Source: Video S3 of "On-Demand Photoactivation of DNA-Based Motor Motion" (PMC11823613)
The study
A cell-free system with no organism. The motors are 5 µm silica beads coated with DNA "legs" complementary to RNA "fuel" strands fixed on a gold-coated glass chip. RNase H cuts RNA only when it is paired with DNA. The fuel is covered by photocleavable RNA blocking strands, which 375 nm light is meant to cut and release. The authors test how light exposure of the fuel affects the beads.

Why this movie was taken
It is the full-dose condition (100% UV activation, RNase H present), in a series with 0% and 30%. Left: brightfield (beads). Centre: Cy3 fluorescence (red). Right: merge. Cy3 is on the RNA fuel; the blocking strand carries a quencher, so Cy3 is dark while fuel is blocked, bright when unblocked, and lost where fuel is cut. 100× objective, one frame per 10 s, about 30 min; clock is min:s. Scale bar length not stated.

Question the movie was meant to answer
What happens to the Cy3 signal and to the beads' positions over time, inside and outside any UV-exposed area?

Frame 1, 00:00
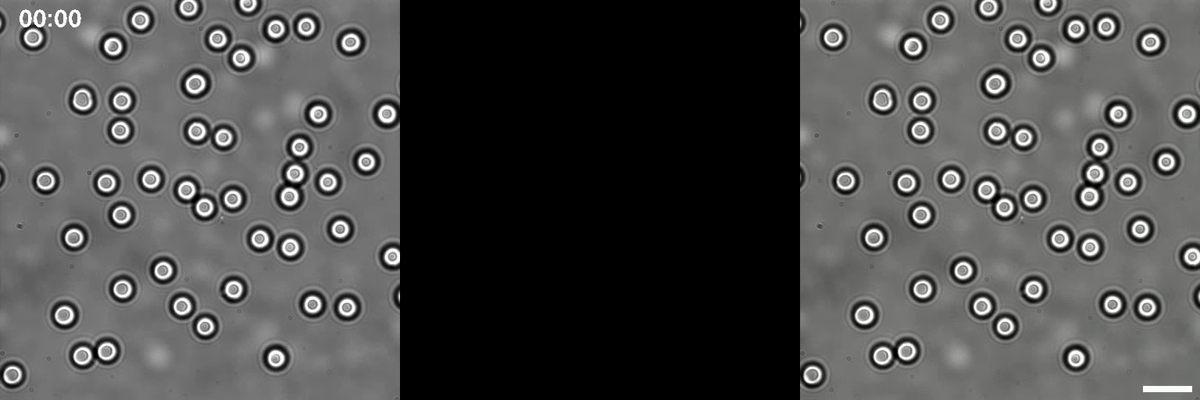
Each motor here is a 5 µm silica bead whose DNA legs can pair with RNA fuel anchored to the gold-coated chip. RNase H cuts only the RNA of these DNA–RNA duplexes, which frees the legs to bind uncut fuel nearby. In related motors, this burnt-bridge cycle drives rolling, because the spent fuel behind the bead disfavours stepping back. Here, blocking strands cover the fuel, so legs should find little to bind and RNase H, which ignores RNA–RNA duplexes, should have nothing to cut. The experiment asks whether cleaving the blockers with a full 375 nm dose switches on both binding and cutting, and whether this stays within the exposed area.

At the start the system looks switched off. Cy3 is dark across the whole field, including beneath the beads, as expected if the quencher-bearing blockers still sit on the fuel. Darkness alone cannot exclude missing fuel or a signal below the display range; brightening after UV would settle that. About 45 beads lie in one focal plane, scattered singly or in small touching groups, so they have settled at the chip, probably because silica is dense. One frame cannot tell whether they are tethered or diffusing freely, and no exposed area is yet distinguishable.

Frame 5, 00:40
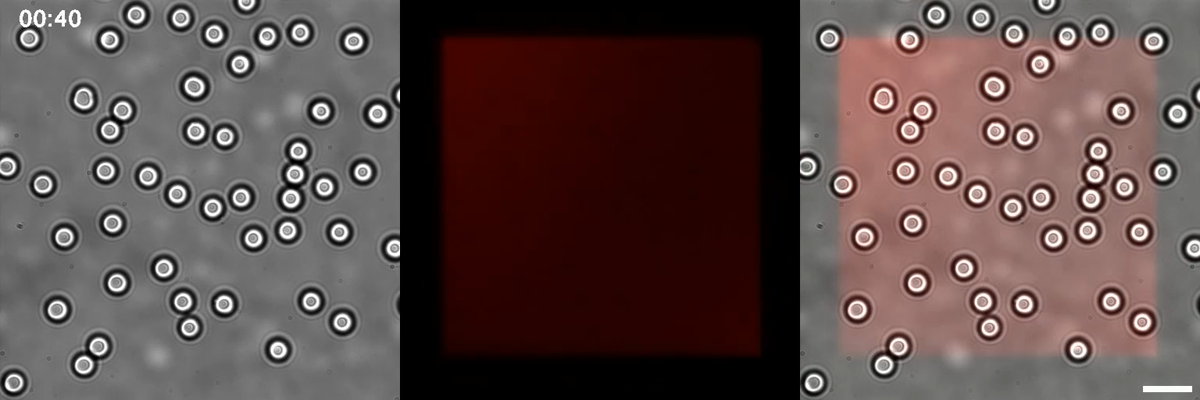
The fuel is being unblocked, but only within a sharp-edged square. Cy3 appears faintly there at 00:20 and is still brightening at 00:40, so quencher-bearing blockers are leaving the RNA. The gradual rise probably combines accumulating photocleavage with the time cut fragments need to melt off. This shows that labelled fuel was present but quenched inside the square. Outside, Cy3 stays dark, as expected if the blockers remain. One side and corner of the square are brighter, perhaps from uneven light or fuel density.

The beads are not yet behaving clearly as motors. Many, inside and outside, shift by up to about half a bead diameter in varied directions, roughly what Brownian motion near a surface would give, so these are not firmly tethered. Several inside end almost where they began, but this mixture does not yet demonstrate leg–fuel binding. No dark tracks mark fuel loss, so any RNase H cutting is too slight to see.

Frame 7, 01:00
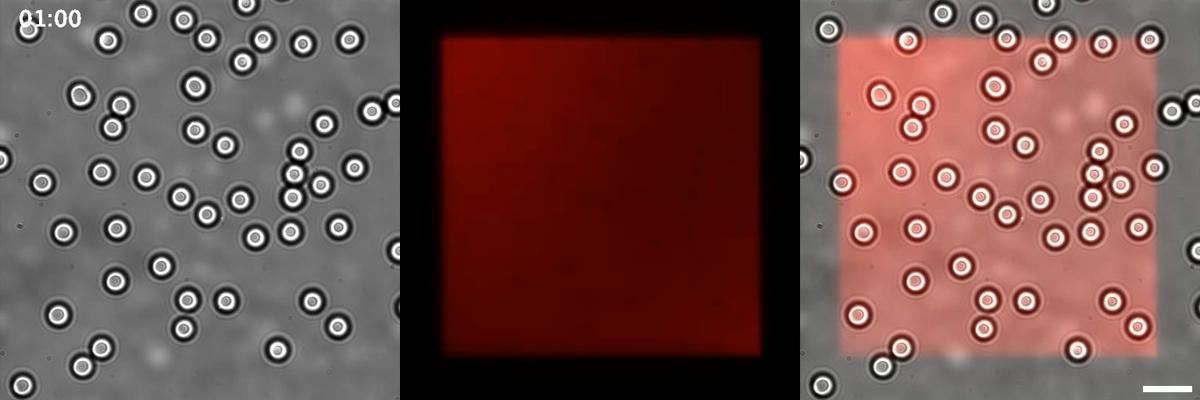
Blockers are still leaving the exposed fuel. Cy3 brightens at both 10 s steps and has not levelled off, so more RNA is becoming available to the DNA legs. The edge stays sharp because the fuel is anchored, and the surroundings remain dark, so release is confined to the illuminated square. The same side and corner still lead.

Faint dim spots, seen at 00:50 and clearer by 01:00, now sit at many bead positions in the square. RNase H may already be cutting fuel paired with legs at these contacts, with the Cy3-bearing pieces lost. However, a bead could also dim the signal by shading or scattering light, or by slowing local unblocking. Spots that persist after a bead moves would indicate real fuel loss, and no trailing tracks are visible yet.

Beads inside may be starting to feel the fuel. Their typical 10 s shift has fallen to about 0.1 bead diameter, from about 0.16 at the start, against about 0.13 outside. That could be the first leg–fuel bonds, but the two groups still overlap, the directions stay mixed and outside beads are few, so neither firm capture nor directed rolling is evident.

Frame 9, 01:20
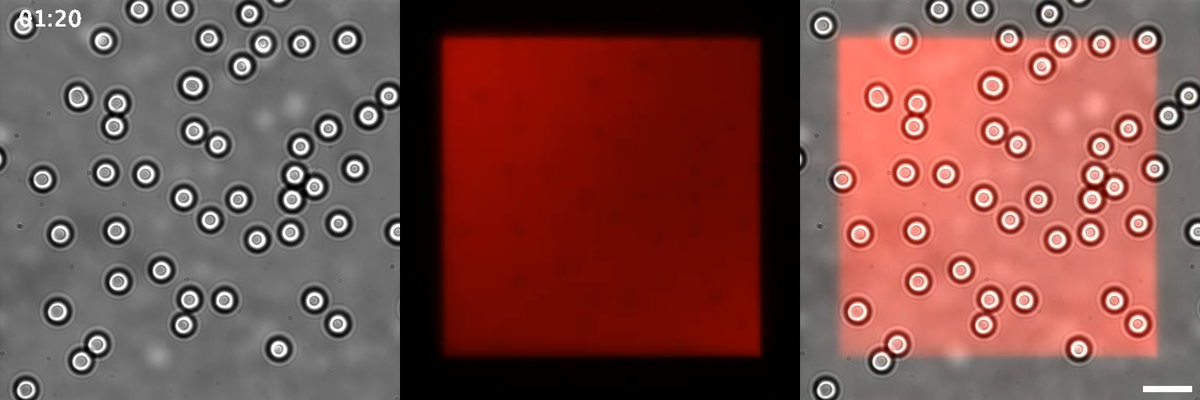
Enough fuel may now be exposed for the DNA legs to hold the beads. Between 01:10 and 01:20 most beads inside the square barely move, typically a tenth of a bead diameter or less, whereas most of the few beads outside still shift by about a fifth to a third, in varied directions. Free diffusion should not stop at the light's edge, so this difference favours leg–fuel binding where blockers have left. It rests on few outside beads and one short interval, so capture is likely but not proven.

Fuel is still being released: Cy3 rises at both steps without levelling off, and the surroundings stay dark. Dim spots at bead positions are more distinct against this brighter background. A held bead would give RNase H repeated access to the same patch, so cutting could be deepening them, but shading or slower unblocking would look the same. No spot has stretched into a track, so the beads seem, at most, tethered and not yet rolling.

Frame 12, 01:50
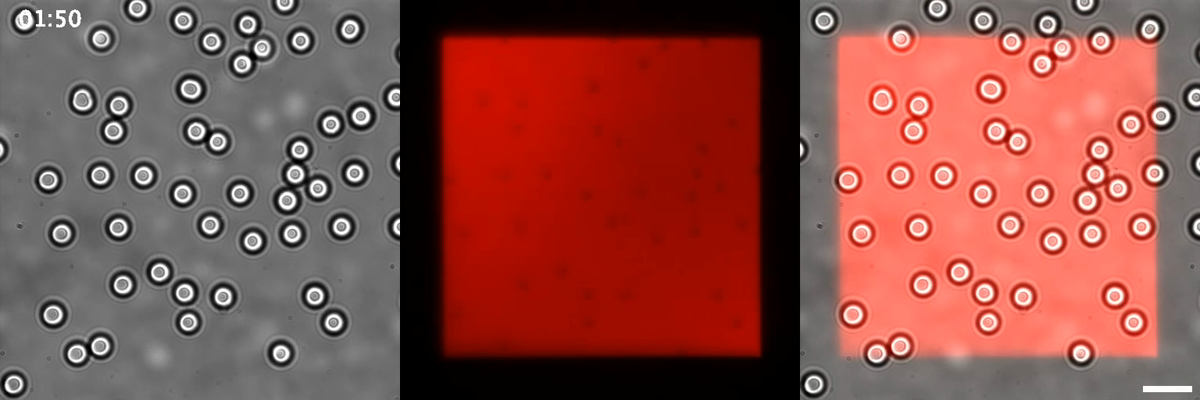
The exposed fuel is still losing its blockers: Cy3 rises at every step from 01:20 to 01:50 with no plateau, while the surroundings stay dark. The growing supply of free fuel probably restrains the beads without stopping them. Over these 30 s most beads inside the square shift by only about a fifth of a diameter or less, in mixed directions, with a few moving further. Several outside or at its edge shift by about a third to a half. This supports leg–fuel binding where fuel is exposed, but still with few outside beads. Loose or intermittent tethering fits better than firm capture.

The dim spots sharpen against the brighter fuel and stay under the beads, following their small shifts, and no clear scar remains at a vacated position. That pattern is easily explained by shading or blocked activation, though light RNase H cutting cannot be excluded. Sustained rolling has not begun.

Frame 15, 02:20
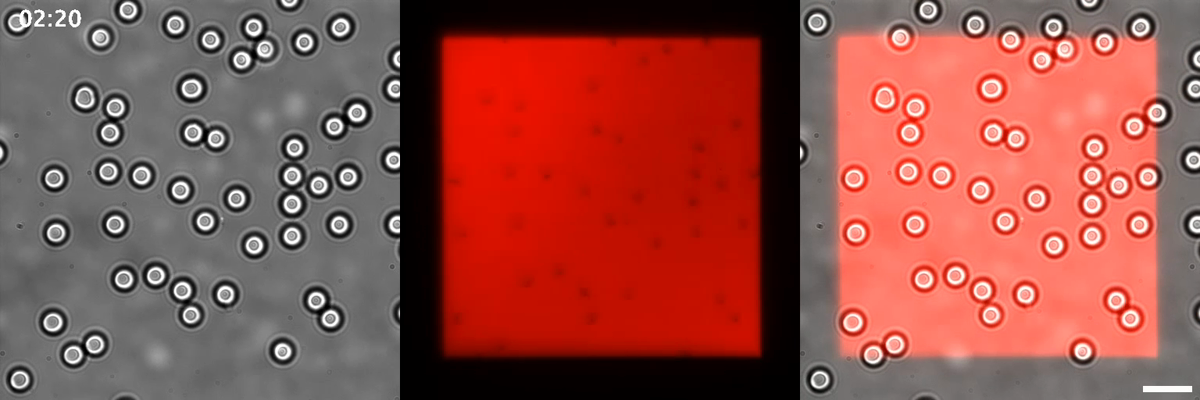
The photocleaved blockers are still leaving the fuel, and RNase H is not yet visibly outpacing them: Cy3 brightens at each step across the whole square with no plateau, while the surroundings stay dark. The initially brighter side remains ahead.

More available fuel has not yet turned the beads into runners. Over 30 s most beads inside the square shift by around a fifth of a diameter, in mixed directions and often partly backtracking, whereas those outside mostly shift by a third or so. This continues to favour loose leg–fuel tethering, probably with bonds breaking and re-forming, though outside beads remain few.

The dim spots still mostly travel with their beads. One bead that moved about a third of a diameter took its spot along without leaving a clear scar, so shading could still explain most of the dimming. A faint separate spot beside another bead stays put as that bead drifts away. The bead's centre never came closer than about half a diameter to it, so a surface defect or thin patch of fuel is more likely there than cutting.

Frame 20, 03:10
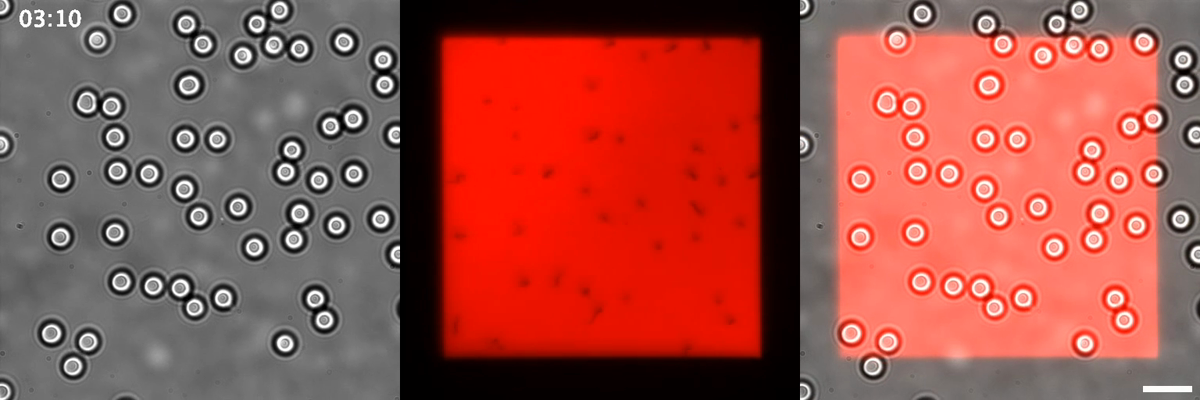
RNase H now appears to be cutting fuel beneath several beads, and those beads are beginning to work as motors. From about 02:40, some dim spots stretch into short dark streaks that match the beads' paths. The clearest follows one bead in the vertical row as it moves almost half a diameter, and the dark line remains where the bead had been. By 03:10 about half of the places that beads have left stay darker than untouched fuel, which shading cannot do. The streaks are much narrower than a bead, as expected for a small leg–fuel contact patch. Delayed unblocking under a bead could contribute, and only a no-enzyme control would exclude it.

The tracks are short and point in different directions. Many other beads inside still have only compact spots, so switching on is uneven. Beads outside generally shift further, by up to about half a diameter or more, but on dark fuel, consistent with free diffusion. Blockers are still leaving: Cy3 keeps rising across the square, except that its brighter side has reached the display limit, so further release there cannot be seen.

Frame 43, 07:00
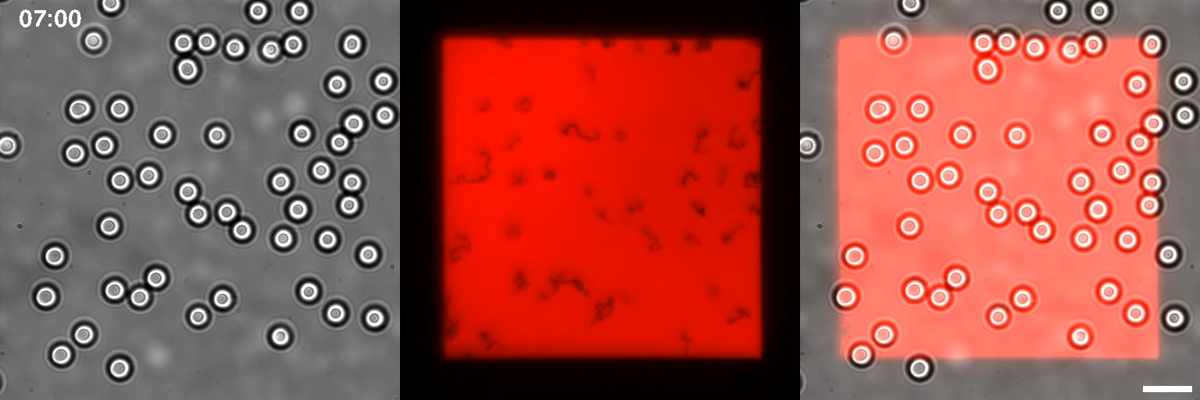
RNase H is now cutting fuel along the beads' paths, and several beads are working as burnt-bridge motors. Near one side of the square, a bead turns and bends back along about two diameters, roughly 10 µm in four minutes (about 40 nm/s, within the 30–50 nm/s average reported for related DNA motors [PMC10891099]), and a thin dark line records the route. Another bead moves about one diameter and leaves a curved trail. Early parts of these lines persist for minutes after the beads leave, so they are lost Cy3-bearing fuel rather than shadow. Delayed unblocking also becomes unlikely, since vacated stretches do not refill.

Exposed fuel also recruits a bead. One that wandered outside without a trail crosses the square's side at about 04:10, at once cuts a narrow line inward for about a diameter, then settles over a dense spot. Leg–fuel binding begins where the fuel is unblocked.

Fresh fuel on either side lets a bead turn, which probably explains the winding tracks. Activity remains uneven: some beads hardly advance and mark only compact or diffuse patches, perhaps from differing leg density or contact.

Unblocking no longer outpaces Cy3 loss: where the display is not saturated, Cy3 peaks at about 04:00 and is about 7% lower now, probably from photobleaching. Beads still outside leave no visible trail, but cutting could not be seen on quenched fuel.

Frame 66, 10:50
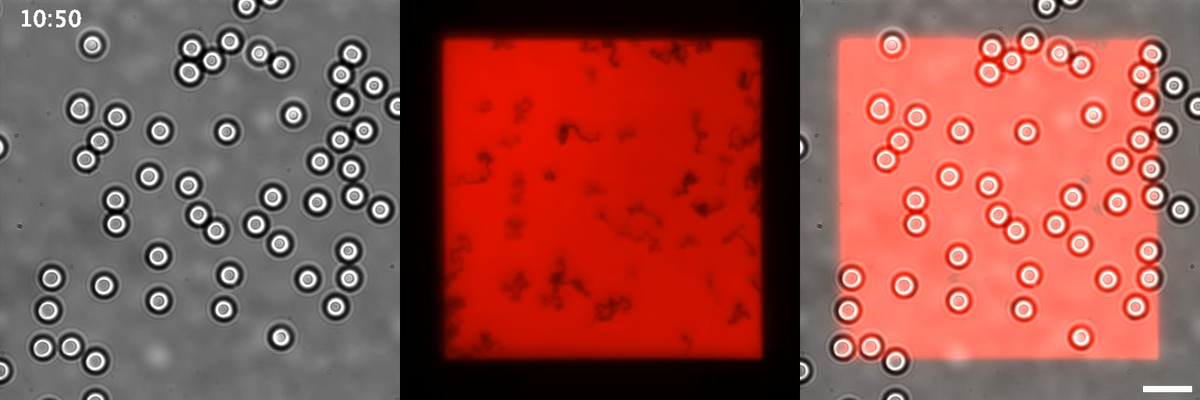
RNase H continues to cut fuel along the beads' contacts, and the motors advance slowly by consuming it. Two neighbouring beads near the centre move about one diameter in opposite directions over nearly four minutes, each extending a dark trail, so flow or stage drift cannot be carrying them. Older tracks stay put, confirming local, lasting fuel loss.

Many trails grow by thickening and folding rather than running straight. The burnt-bridge bias is therefore probably weak: a bead steering off spent fuel can still turn toward fresh fuel beside it. Others stay nearly still over compact spots, or wander over diffuse patches, perhaps from fewer or looser leg contacts.

Cy3 between the tracks keeps dimming and is now about a sixth below its peak. The initially brighter side has come off the display limit and dims too. Photobleaching is the likeliest cause; slow bead-independent fuel loss is possible. Outside, beads still move without trails. One travels about two diameters and crosses into the square at about 10:30, too recently to show whether it will start cutting.

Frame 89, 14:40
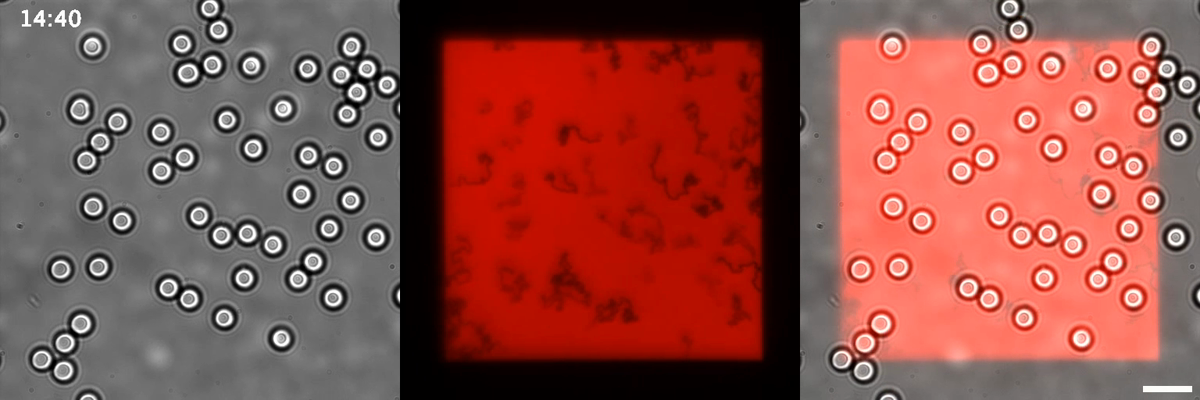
RNase H is still feeding the motors, one stalled motor has restarted, and a newcomer has become a motor. The bead that crossed the square's side near 10:30 no longer drifts without a trail: it follows the inner edge, then cuts a thin winding line inward along about two diameters. The same bead left no visible mark outside, so meeting exposed fuel switched on its binding and cutting, or at least made them visible.

A bead near the centre sits over its compact dark spot until about 12:00, then moves off by about half a diameter within 40 s and cuts a curved track that later folds back. Its old spot stays dark without it, so this was spent fuel rather than shadow. Stalling is therefore not always a lasting defect of a bead. It may have been trapped on depleted fuel until a few legs reached uncut RNA at the rim, though that is a guess.

The longest run comes from a bead to one side of it, which covers a little over two diameters (about 11 µm) in under four minutes along a new winding line. Elsewhere tracks close into loops around uncut fuel or thicken, consistent with weak directional bias.

Cy3 dims steadily across the whole square; photobleaching remains likeliest. Beads still outside regroup without trails.

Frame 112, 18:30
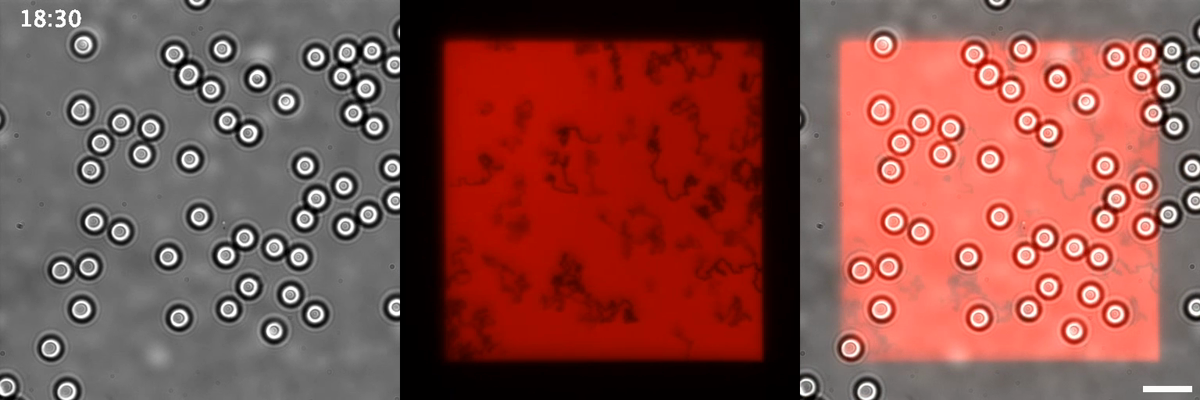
RNase H is still cutting fuel under the motors, but most now deepen or fold existing tracks rather than open long new ones. One bead near the upper edge advances about one diameter inward, and its dark trail lengthens to match. A bead left of centre covers a similar distance, moving up and then sideways, and leaves fresh dark patches. The bead at the end of a long winding track hooks back and makes a dense spot, then moves off beside it by 18:30. This resembles the earlier stall and restart: probably spent fuel holds it until some legs reach fresh RNA, though that remains a guess. With fuel left around most tracks, overall exhaustion is unlikely to explain the short advances.

Old tracks do not refill or drift. Cy3 between them keeps fading, consistent with photobleaching, so absolute darkness is a poor measure of cutting.

Outside, the group at the lower corner loosens. One bead travels about two diameters without a visible trail, as free diffusion over blocked fuel would allow.

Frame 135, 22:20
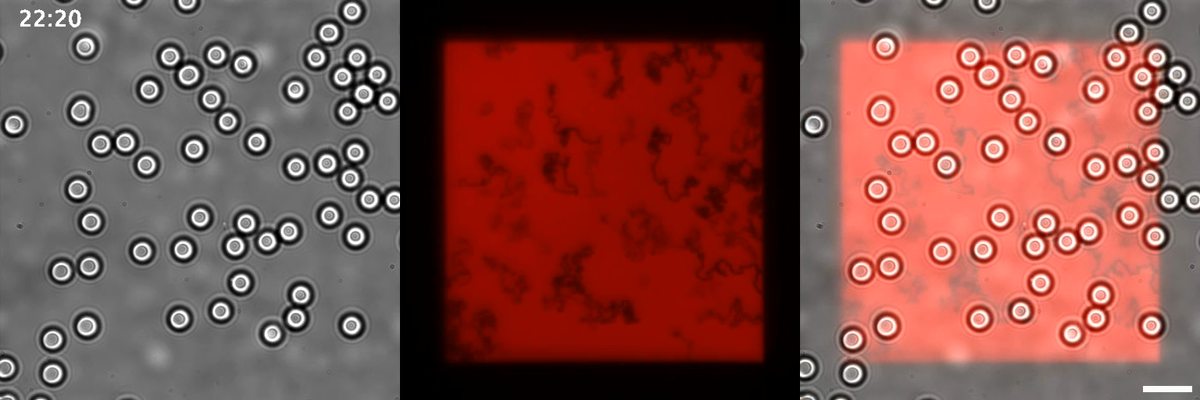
RNase H and fresh fuel can still support a new run late in the movie. One left-of-centre bead leaves the dense end of an existing track and travels about one and a half diameters (roughly 8 µm) toward the upper edge, cutting a thin, winding line through uncut fuel. Nearly all of this happens by 21:00; it then slows, and its newest spot darkens.

Its neighbour shifts only about half a diameter but fills in a broad dark patch. The bead at the end of the long winding track moves aside, doubles back and closes a small loop, again showing weak directional bias. Stalling is now common: of about 38 beads inside, eleven stay within a fifth of a diameter for nearly four minutes, compared with three of 30 in the interval ending at 07:00. Many sit over compact spots, perhaps trapped on spent fuel, or stuck nonspecifically.

Cy3 keeps fading between tracks, consistent with photobleaching. Two outside beads cross the square's side, near 21:20 and 22:00. Neither has cut a clear line yet, so for these two binding to the exposed fuel is not shown.

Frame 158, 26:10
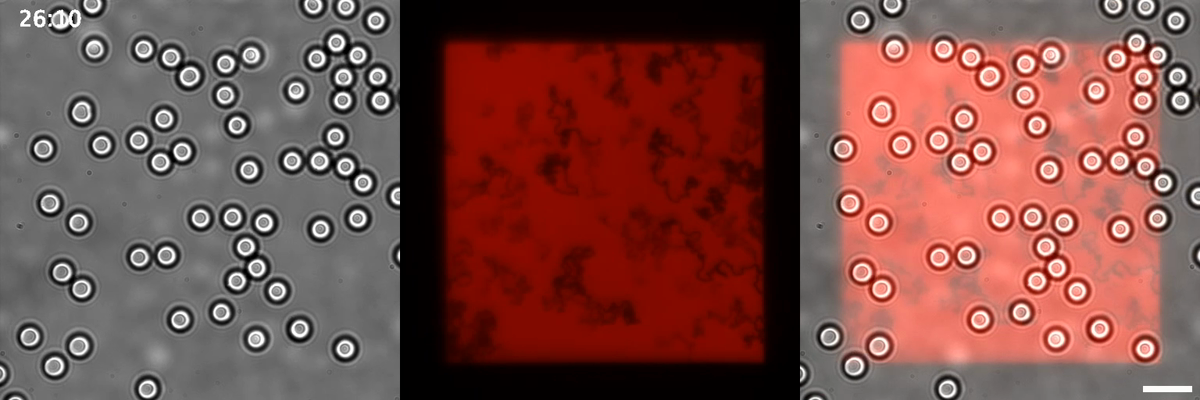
RNase H keeps cutting late in the movie, and the motor behind the recent long run now hooks back. It sits on its newest spot until about 22:40, then turns sharply and ends about one and a third diameters away (roughly 7 µm) through uncut fuel. The new dark branch almost closes a small loop beside the older line, so spent fuel probably steers the bead aside without fixing its heading. Its neighbour reverses locally, making the broad patch denser.

Another bead right of centre moves about one diameter to meet its neighbour, then doubles back by one and a half through a heavily cut area, again showing weak directional bias. About a quarter of the inside beads hardly move.

Cy3 keeps fading between tracks, consistent with photobleaching. Exposed fuel is still converting newcomers: the bead that crossed the square's side near 22:00 now works along the inside of the edge, leaving short dark branches that stay behind as it moves on. A second outside bead reaches another edge by 24:50, lingers there and begins a dark notch at its contact. A third reaches the upper edge without a clear mark, so its capture is not shown.

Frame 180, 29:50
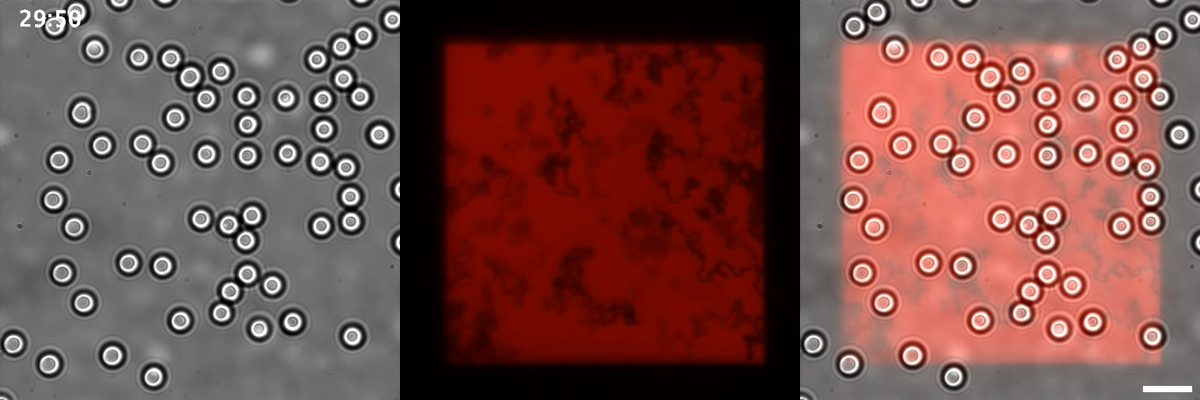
RNase H is still cutting at the end, but fewer beads are advancing. Fresh dark patches appear along the paths of many beads that still move. One near a lower corner runs about one and a half diameters beside the edge and leaves a dark band behind it. The newcomer that had begun a notch moves inward and leaves that notch dark, so it too is cutting fuel. Near the upper edge, one bead shifts over a diameter sideways and leaves a faint narrow line. Its neighbour moves inward by about one and a half diameters, mostly between 27:20 and 28:40, largely along a track another bead had already cut, so it probably rolls on residual fuel or slips with few leg contacts.

Thirteen of 39 inside beads stay within a fifth of a diameter for nearly four minutes, the largest share so far, probably held by multiple leg–fuel bonds, trapped on spent fuel or stuck nonspecifically. Much uncut fuel remains between tracks, so overall exhaustion does not explain it.

Some outside beads travel just as far as the movers, so displacement alone does not identify a motor; the lasting dark trails do. Older tracks neither refill nor drift, confirming irreversible fuel loss. Cy3 between them has fallen to about half its peak, probably by photobleaching. Fuel outside stays dark, so activation has remained local throughout.

